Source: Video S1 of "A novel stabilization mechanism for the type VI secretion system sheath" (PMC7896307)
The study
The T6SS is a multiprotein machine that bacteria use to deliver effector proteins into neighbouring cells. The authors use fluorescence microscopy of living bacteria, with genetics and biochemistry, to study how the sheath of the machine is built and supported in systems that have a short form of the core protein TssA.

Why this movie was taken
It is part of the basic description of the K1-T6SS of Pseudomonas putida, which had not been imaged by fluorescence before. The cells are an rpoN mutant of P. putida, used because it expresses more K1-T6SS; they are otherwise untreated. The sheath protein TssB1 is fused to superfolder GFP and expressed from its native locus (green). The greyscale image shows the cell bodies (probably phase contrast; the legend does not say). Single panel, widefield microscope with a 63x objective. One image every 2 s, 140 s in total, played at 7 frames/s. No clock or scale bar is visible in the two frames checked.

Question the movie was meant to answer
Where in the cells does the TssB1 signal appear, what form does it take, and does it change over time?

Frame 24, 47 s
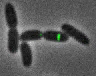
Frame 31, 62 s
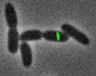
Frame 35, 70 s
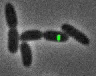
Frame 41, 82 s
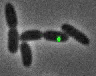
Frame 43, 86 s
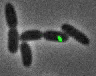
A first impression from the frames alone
The sheath tip keeps sweeping along the far envelope after reaching it, so the sheath leans more before firing. Seen: at 51-56 s the growing sheath stands roughly perpendicular to the cell's long axis, leaning slightly toward the outermost rod. It reaches the far envelope at 58-62 s, and by 68 s the tip has moved toward the first rod by about a quarter of a cell width (estimated by eye) while the wall-side end stays put. Known: in enteroaggregative E. coli, sheaths slide or bend when the distal stopper TagA is missing. Inference: subunits may still be added after contact, making the sheath longer than the cell is wide and forcing it to tilt. The distal end may be only loosely held until firing, which matters for a system with short TssA that relies on accessory proteins such as TagB1. A complete sheath pivoting passively could look the same.

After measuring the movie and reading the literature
One sheath's tip slid along the wall
In the one Pseudomonas putida cell that could be followed, the sheath of a toxin-firing machine reached the far side of the cell and its tip then moved about a quarter of a micrometre sideways in 10 seconds before the sheath fired; why it moved is not settled.

Untested first: I could not replicate this. One of one sheath that crosses its cell does it; the other movie shows TagB1, not sheaths. There is no 3D, no unclipped signal and no mutant movie, so the cause is not tested.

The type VI sheath is a spring built across the cell. Some species clamp its far end; the short-TssA system filmed here is said not to.

Seen: the sheath grows at 0.27 px (28 nm) per frame, upright to the far wall, with 0 of 11 frame steps turning by more than 3 deg. From frame 29 to 34 (56-66 s) the tip moves 2.25 px, 0.23 um, toward the first rod; the angle swings 23 deg, half of it in one step, and 3 of 5 steps exceed 3 deg. The base holds. The tilt begins before the codec re-encode and appears in the printed 60 s still. On firing the short sheath is upright for three frames.

Is it pushed by extra growth? Partly supported. The tip's distance from the base along the wall normal stays at 6.9-7.0 px, whereas a finished sheath pivoting rigidly in the plane would fall to about 6.3; with errors of 0.06-0.11 px that rival fails for the whole sweep. But several measurements go against the reading. The length gain of 0.54 px is only about 2.4 sigma once errors are taken from shuffled residuals. Growth nearly stops after frame 31 while the tip moves another 0.6 px. Signal per length falls slightly, as an out-of-plane swing would give. And the contracted sheath, no longer spanning the cell, later swings between +39 and -33 deg, 7 of 10 steps above 3 deg, so large rotation does not require wall contact, and the upright stance after firing may not be recoil. Bending is not established.

I give a sliding, unclamped tip about one in two. Out-of-plane rotation is the main rival. TagB1 at the tip is contradicted by its baseplate location.

The source paper prints the leaning sheath without comment, draws an upright one, and reports leaning only for the polar H3 sheaths of P. aeruginosa. The nearest known result, PMC6450956, shows elongating sheaths sliding and tilting with a fixed base in E. coli anchor and TssA1-truncation mutants; PMC6745524 shows the same in V. cholerae. What is left as new is one example with tssA1 and tagB1 intact.

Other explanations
1. Out-of-plane rotation into the focal plane, with or without contact (about 0.25). For: single plane, abrupt first step, small fall in signal per length. Against: that fall (3.6%) is less than the roughly 8% expected and within error; length gain over 29-31 matches prior growth. Not excluded.
2. Rigid in-plane pivot of a complete sheath: whole sweep about 0.08; frames 31-34 alone about 0.4. Against, whole sweep: normal distance stayed 6.92 +/- 0.11 px instead of falling to about 6.33. For, late part: length flat after frame 31.
3. Loosening of the base or baseplate just before firing, letting the sheath swing as the contracted one later does (about 0.12). For: contracted sheath swings widely. Against: base rows do not move and the sheath stands upright for three frames after firing.
4. Neighbouring rod touching near x = 60-62 px steers the tip (may add to the reading; one event cannot test it).
5. Drift, cell motion, codec or display (about 0.05 together). Against: base fixed, onset before the re-encode, Fig. 1D still. Cell motion itself untested.

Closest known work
Nearest: PMC6450956 (opened, passages), EAEC TssA1 truncations and delta-TagA: the tip reaches the inner membrane, the sheath keeps elongating, the tip slides and the angle becomes shallower with the proximal end fixed, until contraction. Same in form; differs in being mutants with longer growth, while wild type was static.
PMC6745524 (opened, passages), V. cholerae delta-tagA: continued polymerisation tilts and bends the sheath; also suggests some systems contract on arrival before excess extension. 
PMC7545191 (opened, passages): long curved sheaths in delta-tagA. 
PMC5511345 (opened, passages): distal growth, length tracks diameter; no sliding in passages read. 
PMC11106082 (opened, passages): TssA chimeras; no sliding in passages read. 
PMC9993120, PMC5363822 (search only): K1 regulation and function.
Left as new: one example, in a short-TssA system with tssA1 and tagB1 intact (rpoN background).

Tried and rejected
Chroma-only tracking: 2x2 blocks. Drift from phase: practically unchanging image. Flux as TssB1 addition: core pixels clip. First-rod focus as fiducial: nothing above threshold. Formal fit errors: too small, replaced by shuffled residuals. Bending: not established, since contracted frame 36 gives -0.024. Elastic spring-back as evidence for load: downgraded, because the contracted sheath soon swings freely. Replication in S2: no sheath label. Moment-based angle agreed with the fit (+7.3 to -15.7 deg).

